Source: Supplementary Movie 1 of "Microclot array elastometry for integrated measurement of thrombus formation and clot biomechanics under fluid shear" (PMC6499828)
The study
The authors build a microfluidic device in which human platelets flow over small collagen samples in an array of microwells, each with a pair of flexible PDMS micropillars that act as force sensors, and use it to study blood clot mechanics under flow.

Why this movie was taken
It documents a preparation step, before any platelets or flow. Human umbilical vein endothelial cells (HUVECs) were mixed with unpolymerized collagen type I (about 3 mg/mL), spun into the microwells, polymerized and kept in standard culture. No drug treatment is mentioned. The view is a single grey-scale transmitted-light panel of one rectangular microwell with its two micropillars seen from above; there is no fluorescent marker. The dark round object at the right pillar is not explained. The printed clock runs from 03:00 to 20:00 hours; 52 frames, so about 20 min apart if evenly spaced (inferred). The clock's zero point is not stated. No scale bar; the paper gives pillar dimensions of 42 µm wide and 81 µm deep.

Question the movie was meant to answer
What do the cells and collagen in the microwell do during the hours of culture, and how are they arranged relative to the two pillars?

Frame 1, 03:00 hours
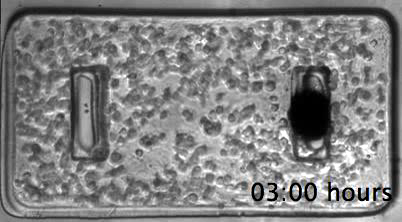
Human umbilical vein endothelial cells are suspended in a collagen I gel that surrounds two flexible PDMS pillars, and together they make up a small mechanical system. In other collagen gels, cells grip the fibrils through integrins such as α2β1, extend protrusions, and pull with actomyosin. The loosely linked fibrils are drawn together and water is squeezed out, so a free gel shrinks. A gel caught on pillars shrinks mainly where nothing holds it, builds tension between its anchors, and tends to align cells along that line. The movie tests whether these cells do this within hours, which would leave a collagen-rich tissue strung between the force sensors, ready for platelets later.

At 03:00 the cells have not visibly compacted the matrix. They lie all around both pillars and almost out to the well walls, including behind the pillars, so the gel probably still fills the chamber, although the fibrils themselves are not resolved. Most cells are still rounded, as expected soon after suspension and spinning down; a few look elongated or sit in small clumps, which could be early spreading or simply overlapping cells at different depths. No shared orientation between the pillars is evident. The opaque body on one pillar is not cellular; it is probably a nickel microsphere, which closely related microtissue wells carry on one pillar for magnetic pulling and which looks like a black circle from above (PMC5037370). If so, it rides on the pillar and can report its bending.

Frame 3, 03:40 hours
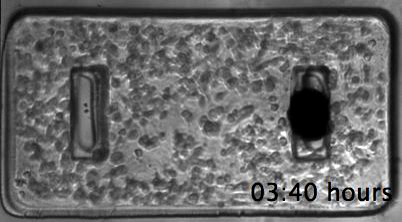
The endothelial cells have not yet visibly compacted the collagen. Over these 40 minutes most recognisable cells and clumps between the pillars keep their positions relative to one another, and cells still lie behind both pillars and close to the well walls. Neither pillar visibly leans inward, so any pull on the gel is still too small or too local to show from above.

The cells do change slightly as individuals. A few, including some between the pillars near the one carrying the opaque body, look more elongated, and some neighbours have shifted by less than a cell width. This fits early probing and spreading, in which cells probably extend protrusions and form integrin contacts with nearby fibrils before their pulls add up. A small focus change also sharpens outlines, so some of the apparent elongation may not be real. The elongated cells share no clear direction, which argues against strong tension aligned between the pillars so far.

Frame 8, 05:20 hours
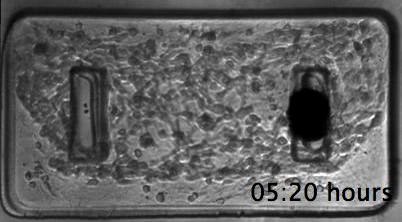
The endothelial cells are now compacting the collagen. Their combined pull has apparently overcome its hold on the chamber walls: the cell layer first comes away at one corner by about 04:20, then peels along part of the adjoining long wall. By 05:00 the corner at the far end of that wall has also cleared, while the middle still bulges toward the wall. Between 05:00 and 05:20 the middle lets go and the edge draws up close to the pillar ends. The opposite long side still reaches near its wall, so release is uneven, probably because adhesion or cell density differs.

Many cells move inward together behind a continuous edge, which fits matrix contraction better than independent migration, although the fibrils themselves remain unresolved. Cells along this edge lengthen and line up from pillar to pillar, suggesting tension is concentrating between the anchors. Neither pillar clearly bends inward, so the walls may still be taking much of the load.

A few cells are left outside the retreating edge, mostly rounded, with an elongated one in the first corner. They may rest on the floor or still be tied to the gel by matrix too thin to see.

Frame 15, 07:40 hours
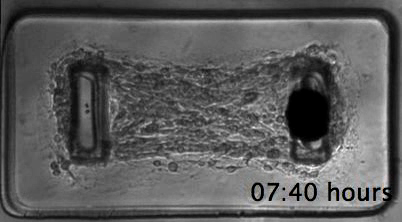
The endothelial cells have finished freeing the collagen from the chamber walls and turned it into a tissue band held by the two pillars. A second sudden release comes between 06:00 and 06:20, when the other long side and the end behind the opaque body come away together; at 06:00 cells still ran out to that far corner. One corner behind the clear pillar then remains as a cell-filled tether, and it is gone by 07:00. After that, sideways compaction is slow, probably because the denser matrix is harder to compress.

The loss of the last tether shows on the clear pillar. Small dark marks on its top hold still until 06:40, step inward by 07:00 and keep moving, while the opaque body moves the other way and the walls stay put. The tether probably pulled that pillar outward; once it goes, the band's tension bends the pillar inward unopposed. The movement is only about 3% of a pillar width, but it is steady.

The band narrows into a waist where nothing holds its sides, while a cuff of cells wraps behind each pillar. Between them, most cells are now elongated and roughly parallel to the pillar axis, consistent with actomyosin tension and, probably, aligned fibrils. Many cells outside the edge have followed it inward, so unseen thin matrix probably ties them to the band.

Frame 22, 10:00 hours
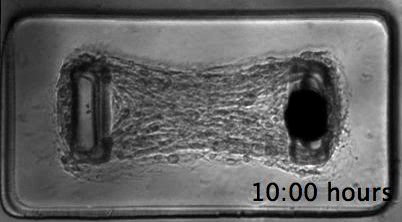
The endothelial cells keep tightening the tissue, but gradually and without another sudden release. The waist narrows a little from both sides, the cuffs behind the pillars draw in closer, and outlying cells, including the clump off one cuff corner, are pulled toward the main mass. Most of the loose row along one long side now lies against the band, though several of its cells remain rounded.

Cell alignment changes more than tissue size. Cells at the free edges form smoother, longer strands, and interior cells lie more parallel through the waist, then fan out toward the pillar ends. A paler wedge beside each pillar's inner face probably holds thinner tissue, with load passing around it into the cuffs. Cells probably pull fibrils into line and then orient along them, a feedback known from other constrained gels.

The pillars bend further inward. The clear pillar's top and the opaque body each shift toward the middle while the walls stay put, and the clear pillar has now moved about 5% of a pillar width since before the last tether broke. Opposed movement of both ends is what one contracting band between two springs should produce, so axial tension is probably still rising.

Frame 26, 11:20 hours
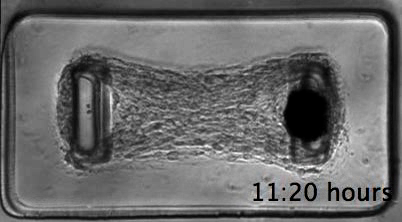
The endothelial cells keep loading the pillars although the tissue's width hardly changes. The waist narrows only slightly, yet the clear pillar's top moves inward at least as fast as before; the opaque body's own movement is too small to separate from error over this interval. Contraction has therefore not yet balanced pillar stiffness: the cells are probably raising tension along the band while packed collagen resists further sideways shrinkage.

Most of the visible change is at the surface. Behind the clear pillar, the cuff loses its bumpy outline and becomes a smooth, rounded edge, mostly by 10:40. The fringe off its corners and along the nearby long side is then drawn in, although a focus change at 11:20 exaggerates how much has disappeared. Rounded cells along that side flatten against the band. Surface cells are probably spreading, forming junctions and pulling along the edge, but matrix tension alone could also smooth it. The other cuff still carries loose cells or fragments at one corner.

Inside the band, individual cells are harder to distinguish and the texture is finer, which fits thinner, more closely packed cells along the pillar axis.

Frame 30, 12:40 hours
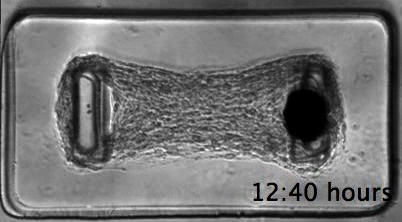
The endothelial cells now hold the tissue near a plateau in shape, but not yet in load. The waist and cuffs barely change in overall size, while the clear pillar's top keeps creeping inward, a little more slowly than before. Nearly constant width with a pillar still bending means the cells are probably still raising actomyosin tension along the band, against packed collagen that yields little sideways.

Cells still rearrange at the surface. The ragged tuft on one corner of the clear pillar's cuff is gradually drawn in, and the cuff looks smooth by 12:40, although a focus change then exaggerates the last step. Along the nearby long side, the cleft between the band and its outer row becomes less distinct as those cells settle against it. From 12:00 a thin strand stands out from that side's cuff corner and lengthens by 12:40, either a growing cell protrusion or a loose matrix fibre.

Inside, cells remain parallel through the waist and fan out toward the pillars, so the established tension pattern persists.

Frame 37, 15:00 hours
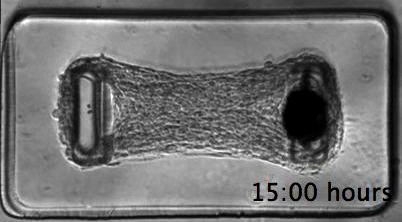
The endothelial cells absorb the last loose cells along one long side while the band slowly tightens. The cleft between the band and that outer row closes, mainly by about 13:40, leaving a smooth concave edge. The waist narrows slightly, mostly from this side. The thin strand at that side's cuff corner lengthens along the edge until about 13:40 and then settles against the tissue, which fits a cell spreading along the surface, though a loose fibre drawn in by tension remains possible.

Both pillars still creep inward, the clear one at roughly half its earlier rate, so axial load is probably approaching a plateau but has not reached it. Behind the clear pillar, the cuff thins a little, which fits cells still pressing the matrix against the anchor.

Small bodies now break the smoothed surface: a nub on the clear pillar's cuff from 13:40, a smaller rounded body at that cuff's corner by 14:40, a single larger round cell behind the pillar from 14:40, and another near the other cuff's shoulder at 15:00. They could be cells rounding up to divide, blebbing, or being shed, which a single moment in transmitted light cannot distinguish. Interior alignment persists.

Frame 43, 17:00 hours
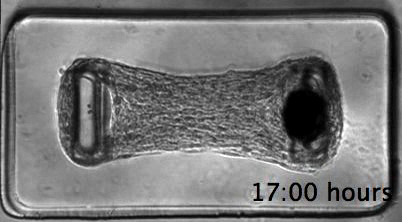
The endothelial cells are still slowly compacting the tissue while finishing its surface, and some surface cells probably divide. The large round cell behind the clear pillar is replaced at 15:20 by two smaller ones side by side, and both are flattened or gone by 15:40. The round cell near the other cuff's shoulder follows the same course: one at 15:00, two small bumps at 15:20, nearly flat at 15:40. Cells on flat substrates typically round up completely to divide (PMC4872764), so one round cell becoming two that then spread is best explained by division. Without a nuclear marker, blebbing or shedding cannot be excluded.

The waist narrows by about 6%, from both sides, while the clear pillar's top moves inward only a little more and the opaque body little if at all. The cells may therefore be drawing the band's free sides together, with little added pull on the anchors.

One rounded body persists at the clear pillar's cuff corner, and a small bump appears on a waist edge by 17:00. Around the opaque body's pillar, the loose, granular rim gradually tightens into a cleaner outline, probably as surface cells spread and pull along the edge. Fine streaks outside it persist, possibly residual matrix or a surface feature. Interior cells stay parallel through the waist and fan toward both pillars.

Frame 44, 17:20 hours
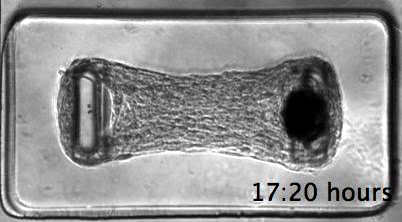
The endothelial cells hold the tissue at its plateau over these 20 minutes. The waist, both cuffs and the clear pillar's top keep their positions, so any further contraction is too small to see, while the cells presumably maintain tension. Interior cells remain parallel through the waist and fan out toward the pillars.

Only the surface changes slightly. The small bump on the waist edge flattens, so it was probably a briefly rounded or protruding cell that settled back, although blebbing is also possible. The rounded body at the clear pillar's cuff corner persists but looks less distinct.

The opaque body's inner outline becomes a little more pointed, but its outer side and the surrounding cuff stay put, so this is not evidence of more pillar bending. The streaks between that cuff and the wall look sharper because focus shifted; they are not newly deposited matrix, and whether they are residual collagen or a surface feature remains unresolved.

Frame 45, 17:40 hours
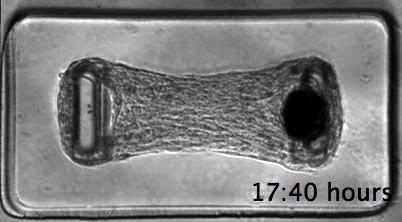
The endothelial cells keep the tissue at its plateau, with only slight tidying of one free edge. Along one long side of the waist, the remaining unevenness smooths and the edge sits marginally farther inward, while the opposite edge, both cuffs and the clear pillar's top stay in place. Surface cells are probably flattening and pulling along the edge, though a change this small adds little evidence of further compaction. Interior cells remain parallel through the waist and fan out toward both pillars, so the tension pattern appears unchanged.

The rounded body at the clear pillar's cuff corner is still present but small, and its fate is unresolved.

The opaque body looks rounder again, so the pointed inner outline noted at 17:20 was probably optical rather than a real change. The streaks beyond its cuff fade as focus shifts, which does not show that cells removed or pulled in any residual matrix.

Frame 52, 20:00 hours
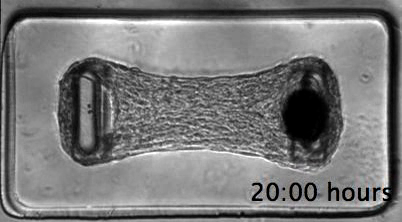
The endothelial cells end the recording still compacting the tissue very slowly. The waist narrows by roughly another 5%, about equally from both long sides, while neither the clear pillar's top nor the opaque body moves measurably farther inward. The remaining contraction therefore mainly packs the unrestrained sides, and the pillars probably bear a near-steady load.

Surface cells remain active. A single round cell stands out near the other cuff's shoulder at 18:40, two smaller ones sit side by side there at 19:00, and both are flattened by 19:20. This repeats the one-to-two sequence seen at 15:00 to 15:40, so division of a surface cell followed by spreading is the likeliest reading, although nuclei are not visible. The rounded body at the clear pillar's cuff corner is lost from view by about 18:20, either flattened or shed. A low bump beside the clear pillar's cuff becomes prominent by 19:40 and remains at 20:00; its nature is open.

Interior cells still run along the waist and fan around both pillars, although their texture looks coarser as focus changes. Over the recording, the cells have turned a well-filling gel into a compact, aligned band anchored around both force sensors. The pillars' inward bending shows that it is under tension, but the force is not calibrated here.

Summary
Endothelial cells and collagen act here as a contractile tissue. Cells probably grip fibrils through integrins and pull with actomyosin; the pillars resist, so the gel collapses where nothing holds it and cells align between anchors. At 03:00–03:40, mostly rounded cells fill the well. Retraction starts at one corner by about 04:20; both corners of that long wall clear by 05:00, and its middle lets go by 05:20. The other long side and the end behind the opaque body free together at 06:00–06:20, and the last corner tether by 07:00. As that tether goes, the clear pillar's top begins to bend inward, and the opaque body, probably a nickel microsphere on the other pillar, moves the opposite way. By 07:40 a waisted band joins both pillars, with cells elongated along it and cuffs behind each pillar. Bending continues past 12:40, slows, and levels off by about 17:00, when the clear pillar's top has moved just under a tenth of a pillar width. Meanwhile surface cells smooth the edges, absorb stragglers and probably divide. The waist still narrows until 20:00, to roughly 40% of the well's width.

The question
The movie answers this clearly for arrangement and partly for mechanism. Cells begin spread throughout the well (03:00) and end as one compact band that spans the pillars and wraps behind both (07:40 onward). Cells run parallel through the waist and fan toward each pillar (12:40, 17:00). Their collective inward movement and the opposed bending of the pillars fit cell-driven collagen contraction, but the fibrils are not resolved, and no cell-free gel or myosin-inhibited control excludes other causes. Bending is small but consistent, with the walls as a fixed reference; force would need the pillar stiffness and the height at which the band sits, and the opaque body is a noisier marker than the clear pillar's top. The view from above also hides tissue thickness.

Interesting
1. The tissue frees itself unevenly, in bursts at 05:00–05:20 and 06:00–06:20, and pillar bending begins only when the last tether breaks (06:40–07:00). Wall adhesion may fail once tension passes a threshold, after which the pillars take over the load. The sequence is certain, the cause moderately likely. Imaging labelled collagen while varying wall coating or contractility with blebbistatin would test it.

2. Shape and load change on different schedules. From 10:00 to 12:40 the clear pillar keeps bending while the waist barely narrows; after 17:00 the waist narrows by about 6% with no further measurable bending. Cells may first raise axial tension, then pack or remodel matrix sideways under steady load. The measurements are clear; the interpretation is tentative. Calibrated pillar tracking, collagen imaging in three dimensions and late myosin inhibition or matrix metalloproteinase blockade would separate elastic tension from permanent remodelling.

3. The ragged surface becomes smooth, and at three places one round surface cell becomes two and then flattens (two at 15:00–15:40, one at 18:40–19:20). Endothelial cells are probably dividing while under tension and may be forming a continuous covering. Smoothing is certain, division likely, a covering only possible. A nuclear reporter, a death dye and VE-cadherin staining would decide. A covering would also matter for later use, because intact endothelium could hide collagen from platelets.

